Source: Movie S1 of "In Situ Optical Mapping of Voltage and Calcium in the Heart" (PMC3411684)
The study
The authors build an imaging system with one fast camera and switched LEDs to record membrane voltage and intracellular calcium from the rat heart, first in isolated hearts and then in living animals.

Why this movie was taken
It is a proof-of-principle test on an isolated, saline-perfused (Langendorff) heart from a female Wistar rat, in sinus rhythm at about 36 °C. Blebbistatin was given to suppress contraction. Left panel ("Voltage"): di-4-ANBDQPQ, excited with red light. Right panel ("Calcium"): rhod-2, excited with green light. Both panels show the same heart; the two LEDs alternate between camera frames and the signals are interpolated. Colours are normalised fluorescence intensity, presumably blue low to red high (no colour bar in the frames); they are not absolute voltage or concentration. The camera ran at 510 or 530 frames per second, so playback is probably slowed; the movie's frame interval is not stated. No clock or scale bar is visible in the frames supplied.

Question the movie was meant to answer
How do the voltage and calcium signals change across the heart surface during beating, and how do they compare in space and time?

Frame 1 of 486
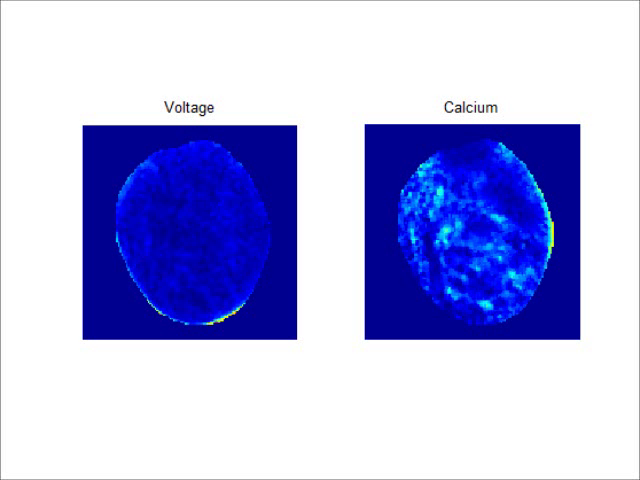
The ventricles of this isolated rat heart appear to be at rest between beats. They form a sheet of electrically coupled myocytes, kept alive by saline perfused through the coronary arteries. In a normal sinus beat, the sinoatrial node fires and the impulse passes through the AV node and Purkinje network, then spreads from myocyte to myocyte through gap junctions. Sodium current depolarises each membrane. L-type channels then admit a little calcium, which opens ryanodine receptors and releases much more from the sarcoplasmic reticulum. SERCA and sodium-calcium exchange later clear it. Blebbistatin blocks myosin, so this sequence can run with little contraction. The experiment asks how closely the calcium transient (rhod-2) follows the action potential (di-4-ANBDQPQ) at each site.

Here the voltage signal is low and nearly uniform across the surface, with no activation front, as expected of repolarised myocytes in diastole. Rhod-2 is also mostly low but patchier. Some patches may still be clearing calcium from an earlier beat, but uneven dye signal or noise amplified by normalisation could look the same, and one frame cannot separate these. The high signal along the heart's margin, at different places in the two maps, is more likely residual motion or edge error than locally active muscle.

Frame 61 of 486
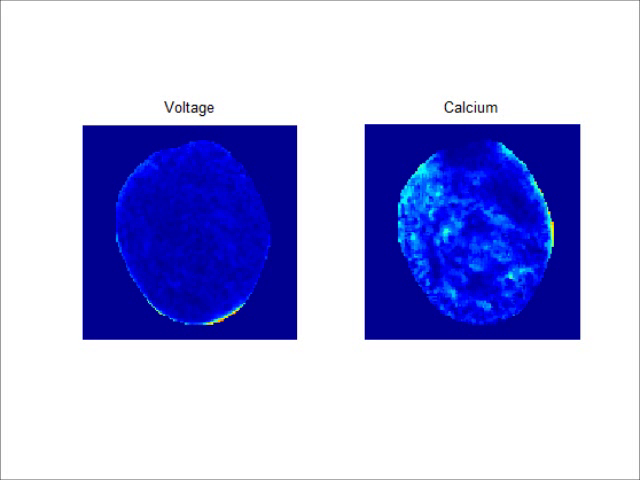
The ventricular myocytes remain in diastole: di-4-ANBDQPQ stays low and even, and no activation front crosses the surface. In resting ventricular muscle, inward-rectifier potassium current holds the membrane near the potassium equilibrium potential. With L-type channels closed, the sarcoplasmic reticulum has no trigger for a coordinated release while SERCA keeps it loaded.

Rhod-2 agrees in showing no surface-wide transient. Its brighter patches soften slightly, but several persist in the same places, including one near the centre and one low on the flank. This weakens the earlier idea that they mark muscle still clearing calcium, since that should give a more general decline; fixed differences in dye signal or normalisation fit better. Rhod-2 rises modestly along the upper flank opposite the brightest margin. With no matching voltage change, this is probably slow drift or slight motion near the edge, although weak local calcium release cannot be excluded.

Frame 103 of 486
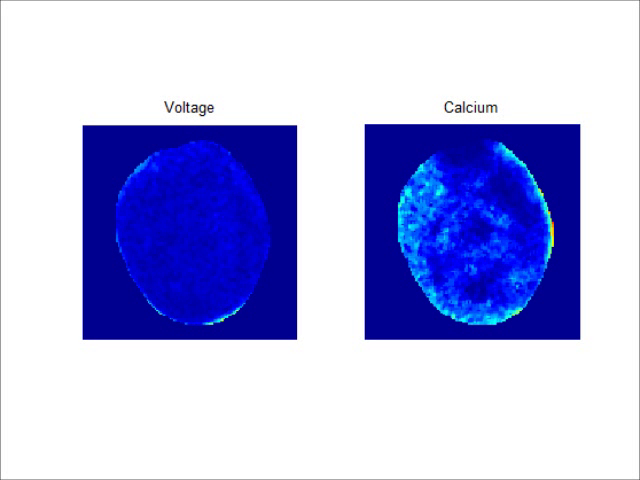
The ventricular myocytes are still in diastole. Across most of the surface di-4-ANBDQPQ remains low and even, with no depolarising front. A triggered calcium transient would need an action potential to open L-type channels first, yet rhod-2 climbs gradually along the upper flank and around the lower end of the heart without one.

Spontaneous sarcoplasmic reticulum release usually starts at scattered sites, so it is a poor match for this broad, rim-following rise. Slow relaxation or shifting of the wall, or baseline drift, is more likely. In support, the voltage signal along the lower margin fades while rhod-2 rises there; the upper flank brightens faintly in voltage too, but far too slowly for a sodium-driven upstroke.

The central and low-flank rhod-2 patches have now largely faded, so my view that they were fixed differences in dye signal was too strong. Late calcium clearance, drift or motion could each contribute.

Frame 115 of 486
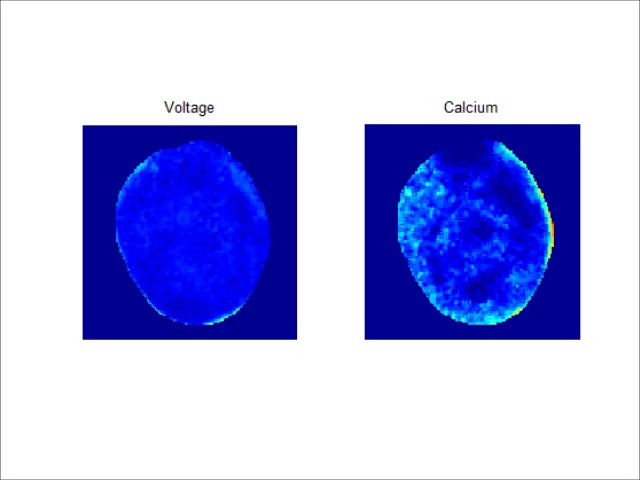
The ventricular myocytes are probably beginning to depolarise. Di-4-ANBDQPQ, flat through diastole, starts to lift faintly and is now slightly higher over most of the surface, most clearly in a broad central area and along the upper flank beside the brightest rhod-2 margin. The lower end and a patch on that same upper flank lag.

This pattern, with no single front sweeping across, suits a sinus beat: the Purkinje network excites the inner wall at many sites, and the wave reaches the surface as broad, near-simultaneous breakthroughs. The rise is still small, so a shared baseline shift remains possible. If it is the foot of the action potential, it looks gradual because slowed playback, interpolation and the summing of light from myocytes firing at slightly different times all blunt a sodium-driven upstroke.

Rhod-2 shows no matching increase over most of the muscle, and even eases slightly along the opposite upper flank. That fits excitation-contraction coupling, in which depolarisation must open L-type channels before the sarcoplasmic reticulum releases calcium. The exception is the leading upper margin, where rhod-2 edges up; because it was already rising there before the voltage moved, drift or motion is likelier than triggered release.

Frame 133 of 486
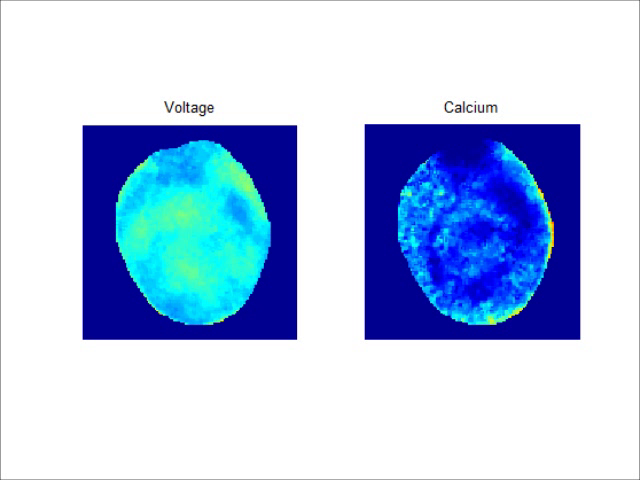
The ventricular myocytes are now firing an action potential almost together: di-4-ANBDQPQ climbs across the whole surface, to nearly half its range where it leads and a little over a quarter where it lags. So large and patterned a rise makes the shared baseline shift I allowed for unlikely. The centre, both flanks and the upper margin near the brightest rhod-2 edge lead, while the upper end, a patch on the upper flank and the lower end (probably the apex) lag. The same separate regions stay ahead throughout, with no front travelling between them, which suits several Purkinje-fed breakthroughs to the surface. Leaders and laggards differ by little more than one displayed map, however, since each map is held for six frames, so a fast wave could pass unresolved and appear as this smooth, in-place rise. The laggards may be late or simply give a weaker signal.

Rhod-2 remains low over most muscle, so calcium clearly trails voltage. It lifts faintly in the centre and along the leading upper margin, possibly the first L-type-triggered sarcoplasmic reticulum release, but the change is still close to the background patchiness.

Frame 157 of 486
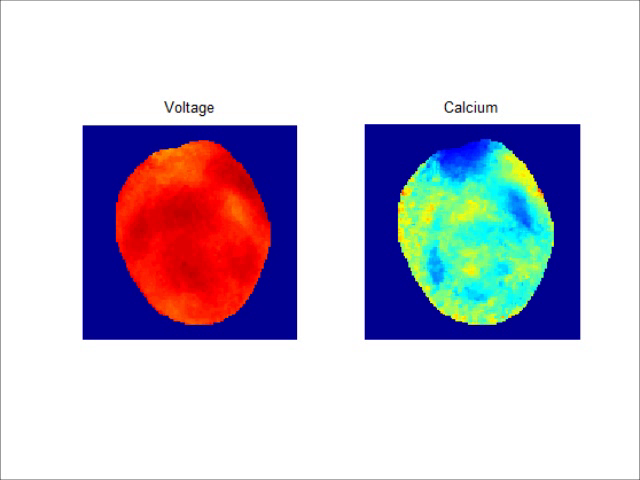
The ventricular myocytes are nearing the peak of the action potential, and calcium release is now under way across most of the muscle. Di-4-ANBDQPQ climbs to about nine-tenths of its range, with the same central and upper-flank areas leading. The upper end and upper-flank patch follow at about four-fifths, so they are depolarising too, probably slightly late.

Rhod-2 rises slowly at first, then steeply toward mid-range, confirming that the faint earlier lift was the start of the transient. The lag fits L-type calcium entry triggering ryanodine receptors, plus the time calcium takes to build up and bind dye. It also argues against simple voltage cross-talk. Calcium rises early in the centre and along the leading upper flank, but stays low at the upper end, the upper-flank patch and a lower-flank patch with little voltage delay. Thus local release or dye loading may differ as well as activation time.

The bright mid-flank rim fades as the muscle brightens, supporting an edge error there.

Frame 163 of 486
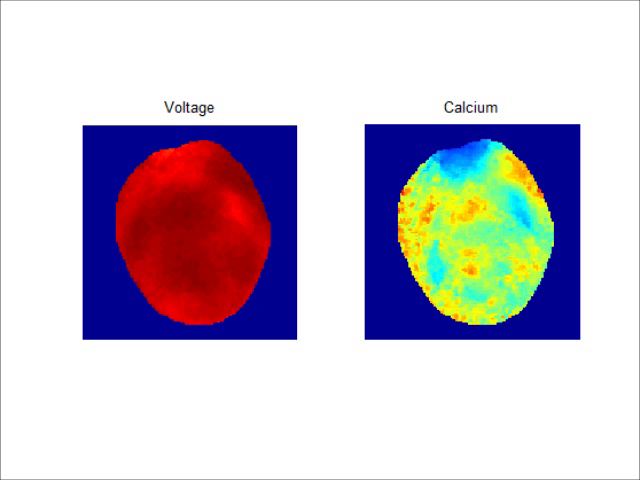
The myocytes are now very near peak depolarisation, while their calcium transient is still building. Di-4-ANBDQPQ reaches the top of its range in the centre and along the leading upper flank, and the upper end, upper-flank patch and lower end close most of the gap. Sodium current has probably largely inactivated by now. Calcium entering through L-type channels is sustaining sarcoplasmic reticulum release, and transient outward potassium current, strong in rat, should soon start repolarisation.

Rhod-2 rises by a similar step almost everywhere, with the centre and both upper flanks ahead. The dim upper-flank and lower-flank patches rise too, and the upper end is lifting, so these regions do release calcium. Their parallel climb suits a later start or a lower baseline better than failed release. Their dimness could also reflect weak dye loading or overlying vessel or fat.

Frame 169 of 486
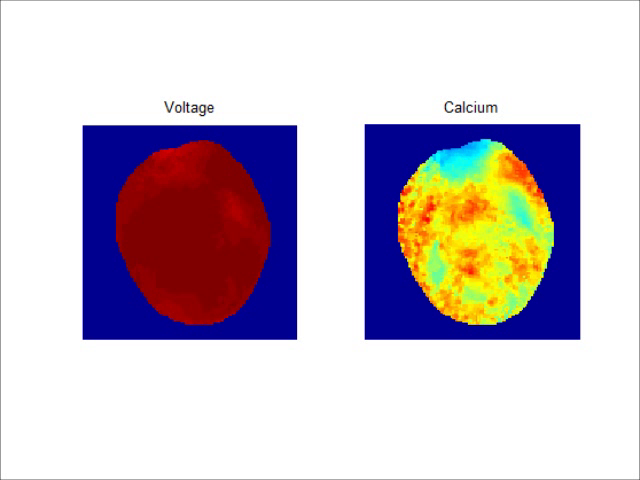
The ventricular myocytes now reach the action potential peak nearly everywhere, while calcium is still accumulating in the cytosol. Di-4-ANBDQPQ sits at the top of its range across the centre and most of both flanks. No repolarisation shows yet, although saturation of the scale could hide its start. L-type current is probably still feeding sarcoplasmic reticulum release faster than SERCA and sodium-calcium exchange remove calcium.

Rhod-2 climbs another step, highest in the centre and upper flanks, and the dim regions rise in parallel. The upper end and upper-flank patch trail in both signals, which favours late activation there, or a shared structural cause such as fat or a vessel. Late activation cannot explain the upper end fully, however: its voltage is almost complete while its calcium is only about a third of the way up. The lower-flank patch likewise pairs fully risen voltage with half-risen calcium. Slower release or a dye difference is therefore likely in both. If each pixel was scaled to its own range, these contrasts report timing more than amplitude.

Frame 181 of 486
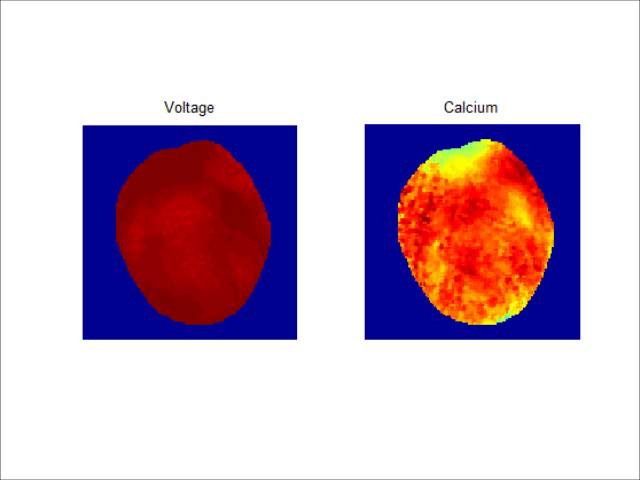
The earliest-firing myocytes have just passed their voltage peak and are starting to repolarise, while calcium keeps rising. Di-4-ANBDQPQ first evens out at its maximum over nearly the whole surface, then dips slightly in the centre, along the leading upper margin and on parts of both flanks. The upper end, upper-flank patch and part of the lower end, which rose last, stay at maximum. This first-up, first-down order supports late activation there and weakens my alternative of a weak signal from fat or a vessel. The near-uniform peak also suggests each pixel is scaled to its own range, so the map compares timing better than amplitude.

Transient outward potassium current and inactivating L-type channels probably drive this early repolarisation. Rhod-2 nevertheless approaches its maximum in the centre and along the leading upper flank, so release, or dye binding, still outpaces removal. The lower-flank patch narrows its gap but remains clearly behind, consistent with slower calcium release or dye response there; the upper end trails furthest.

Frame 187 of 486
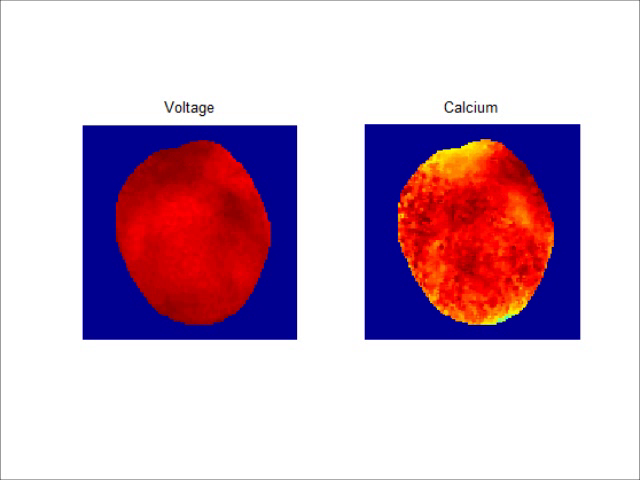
The ventricular myocytes are now repolarising across most of the surface, while their calcium transient is still nearing its peak. Di-4-ANBDQPQ falls modestly but clearly from its maximum, most in the centre, along the leading upper margin and on the opposite flank. The upper end, upper-flank patch and part of the lower end stay highest. The dip in the last note was therefore real, and recovery keeps roughly the order of activation, although regional differences in action potential duration could contribute.

Rhod-2 rises again over most muscle, and the late upper end and upper-flank patch gain clearly, as expected if release there started later. A thin rim at the lower end still lags, perhaps an edge effect. The opposing trends fit the rat's short action potential: outward potassium current lowers the voltage, while the released calcium probably helps to inactivate L-type channels. Calcium already released, and slow dye response, can keep rhod-2 rising until SERCA and sodium-calcium exchange prevail.

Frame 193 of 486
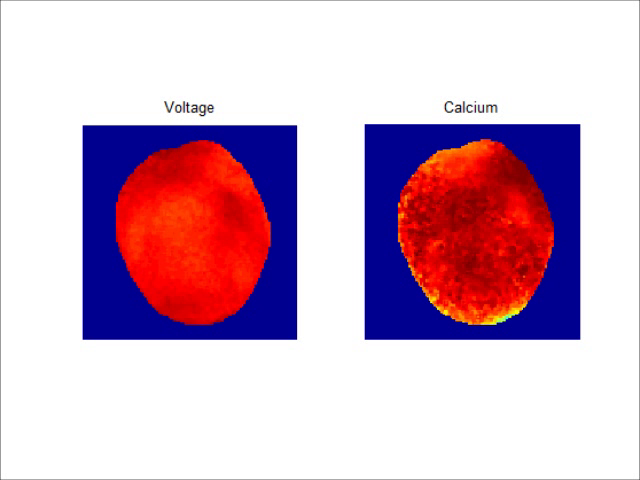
The ventricular myocytes are now repolarising over the entire visible surface while their calcium transient is still filling in. Di-4-ANBDQPQ falls another step everywhere, including the upper end, upper-flank patch and lower end that were still near maximum. These late regions stay highest and the centre and leading upper margin lowest, so recovery continues as a staggered, in-place decline without a travelling front. Potassium efflux probably now outweighs the fading L-type current. In rat myocytes, sodium-calcium exchange, driven by high cytosolic calcium, carries inward current that can slow the later part of this fall.

Rhod-2 is close to maximum through the centre and along the leading upper flank, and the upper end keeps catching up, as expected if its release simply began later. No region shows a clear calcium decline yet, so net removal has not visibly begun. The lower rim barely rises while voltage there behaves normally, which favours an edge or motion error in its calcium signal, although weak release remains possible.

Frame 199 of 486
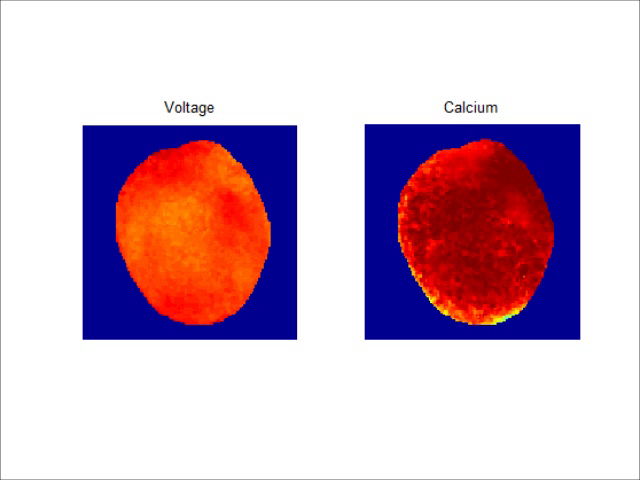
The ventricular myocytes are repolarising steadily just as their calcium transient nears its peak over most of the muscle. Di-4-ANBDQPQ falls by another similar step everywhere, lowest in the centre and along the leading upper margin, while the upper end, upper-flank patch and lower end still trail. Voltage has therefore already lost about a sixth of its normalised range while calcium is still creeping up.

Rhod-2 gains only a little in the centre and leading upper flank, now near the top of the scale, but clearly more at the upper end and modestly in the upper-flank patch. That catch-up suits delayed rather than failed release there, although scaling each pixel to its own range hides how large the release is. Release is probably ending as ryanodine receptors close and sarcoplasmic reticulum calcium falls, bringing it close to balance with SERCA and sodium-calcium exchange; dye kinetics may place the apparent peak late. The opposite mid-flank looks slightly lower in places, but this is within its speckle, so I would not yet call it calcium removal. The lower rim still barely responds.

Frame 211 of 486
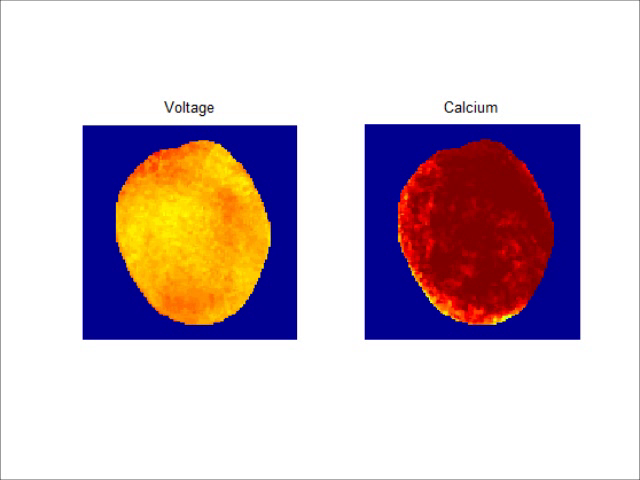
The ventricular myocytes keep repolarising while their calcium transient sits at its crest, so the two signals are now clearly separated in time. Di-4-ANBDQPQ falls further everywhere, to about 70% of its range. The centre and leading upper margin stay lowest, and the upper end, upper-flank patch and lower end trail as they did at activation.

Rhod-2 finishes filling in at the upper end and upper-flank patch, which now reach the top of their scale as the earliest regions begin to leave it. This shows that their calcium peaks later. It does not show that their release is as large, because with each pixel scaled to its own range even a weak transient would reach maximum. Meanwhile the leading upper flank, where calcium rose first, and small patches in the centre, the lower flank and the opposite mid-flank become slightly dimmer. SERCA and sodium-calcium exchange may be starting to win there, but the change is patchy and close to speckle. The lower rim still creeps upward, out of step with its voltage, as expected of an edge or motion error.

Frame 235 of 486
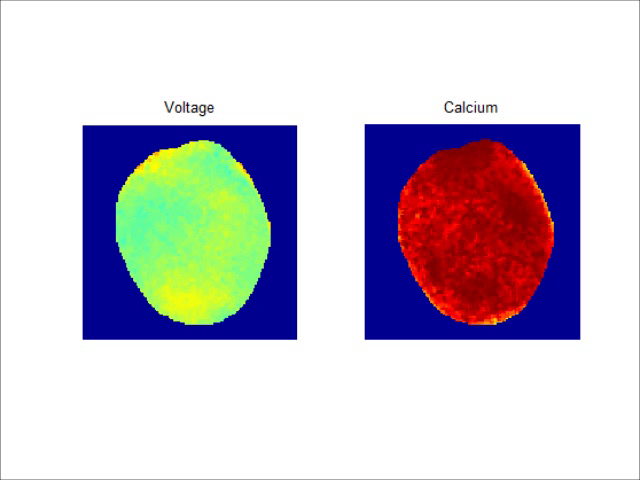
The ventricular myocytes have now begun to clear calcium while repolarisation continues. Rhod-2 first holds near its crest, then slips slightly but broadly below maximum through the centre and both flanks, so the patchy dimming I hesitated over now looks like the start of net removal. The upper end, the upper-flank patch and an area above the lower rim stay highest. These areas also hold the highest voltage, so calcium decline, like release, roughly follows the order of activation.

SERCA is probably doing most of this work, as it does in other rat ventricle studies, with sodium-calcium exchange exporting the rest. Di-4-ANBDQPQ meanwhile falls steadily to about mid-range, so voltage has lost roughly half its range before calcium has fallen much. Slow dye release could exaggerate that gap.

The leading upper margin shows the steepest rhod-2 drop, consistent with early release there, but its thinness, and a lower rim still rising, suggest edge motion contributes.

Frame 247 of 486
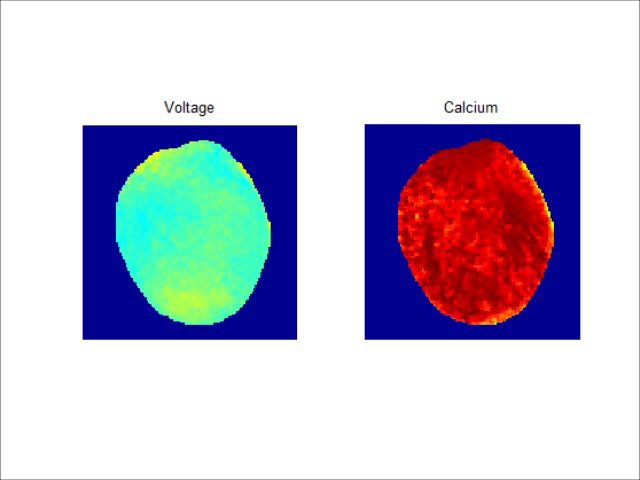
The ventricular myocytes continue to repolarise past the midpoint while calcium clearance gains ground slowly, so voltage still falls well ahead of calcium. Di-4-ANBDQPQ drops below mid-range over most of the muscle, lowest from the opposite mid-flank into the centre. The lower end remains highest, while the upper-flank patch now differs little from its surroundings.

Rhod-2 declines only modestly, but it keeps falling in the centre, along the leading upper flank and on the opposite flank, which confirms that net removal has begun. The upper end and upper-flank patch also slip slightly yet stay among the highest, as expected where release started later. With L-type channels probably largely closed, release has lost its trigger, and SERCA can draw calcium down; falling voltage also favours calcium export by sodium-calcium exchange. The coarser speckle is probably noise or uneven dye signal rather than separate release sites.

The lower rim, which I described as still rising, has now stalled at a lower level, and the leading upper margin falls faster than adjoining muscle, so edge motion remains likely in both.

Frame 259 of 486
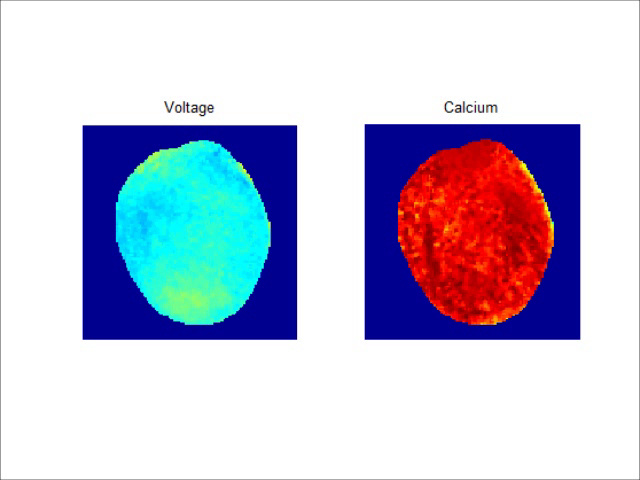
The ventricular myocytes are entering late repolarisation while calcium clearance is still at an early stage. Di-4-ANBDQPQ falls steadily to just under two-fifths of its range over most of the muscle, lowest from the opposite mid-flank into the centre and highest at the lower end. Potassium efflux is probably returning the membrane toward rest, slowed by inward current as sodium-calcium exchange exports calcium.

Rhod-2 slips only a little, most visibly in the centre and on the upper flanks, and the upper end also eases. SERCA must refill the sarcoplasmic reticulum after release stops, so calcium outlasts the action potential, though dye kinetics may prolong the signal.

Calcium stays highest in a band inside the leading flank and in a narrow strip at the lower-flank patch, where voltage is already low. Both include muscle where calcium rose late, so decline still loosely follows release. The lower end, where voltage is highest, loses calcium at about the same small pace as they do, so its slower repolarisation is not yet holding calcium up. Local differences in removal or dye behaviour probably also contribute.

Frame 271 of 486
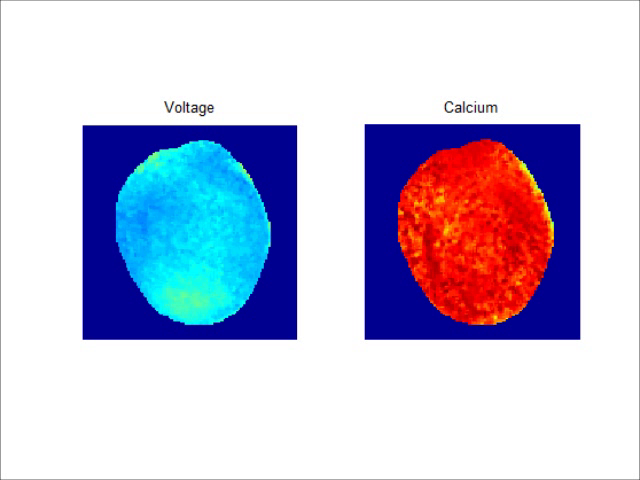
The ventricular myocytes keep repolarising, and calcium removal now reaches virtually all of the muscle. Rhod-2 slips by a small step almost everywhere, including the upper end and the band inside the leading flank that had held highest. It still sits near the top of its range, while di-4-ANBDQPQ is down to about a third. With little L-type trigger left, SERCA and sodium-calcium exchange should be removing calcium without much new release, so the decline should steepen if clearance, rather than drift, is the cause.

Voltage is lowest on the opposite mid-flank, but rhod-2 is most depleted along the leading upper flank, where calcium rose first, so the two recoveries do not map simply onto each other. The lower end stays clearly more depolarised, although the upper-flank patch, also late to activate, has caught up. Late firing alone therefore seems insufficient; a longer local action potential is possible, as is residual contraction, which would peak around now.

A narrow strip on the opposite flank keeps high rhod-2 beside faster-falling muscle. It overlaps the lower-flank patch where calcium rose late, so a delayed transient is the simplest reading, with slower local clearance or an overlying vessel as alternatives.

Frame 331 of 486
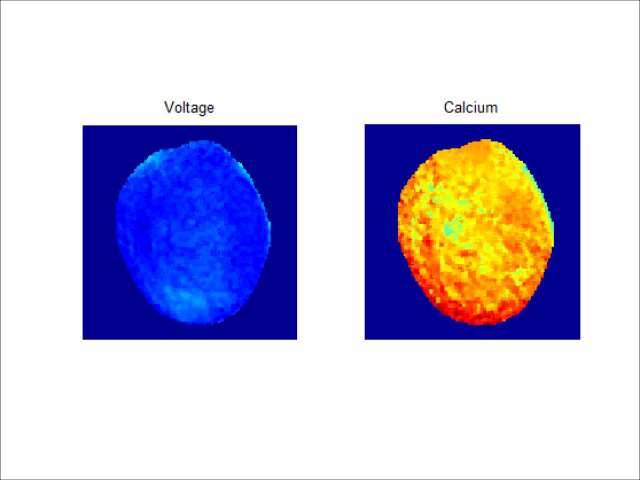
The ventricular myocytes have nearly finished repolarising, and calcium removal is now clearly under way. Di-4-ANBDQPQ falls to roughly 15% of its range, and its descent slows, probably as inward-rectifier potassium current settles the membrane toward rest. Rhod-2 drops to about 70% over most of the muscle, faster than before. This steepening is what I expected if clearance, rather than drift, caused the early decline. SERCA is probably refilling the sarcoplasmic reticulum, while the more negative membrane favours calcium export by sodium-calcium exchange.

Clearance is uneven, and the band inside the leading flank lags. A small central patch falls furthest, to about mid-range, but it lies where rhod-2 was bright in diastole. Across the muscle the fine pattern is now partly reversed from diastole, which suits uneven dye texture shifting or scaling error better than unusually fast local removal.

The lower end falls more slowly than the rest and now keeps the most calcium and the last clear residue of depolarisation. Late recovery could explain both, but rhod-2 at the lower rim first rises further while voltage falls. Together with the steep drop along the leading upper margin, this makes a contribution from residual motion likely.

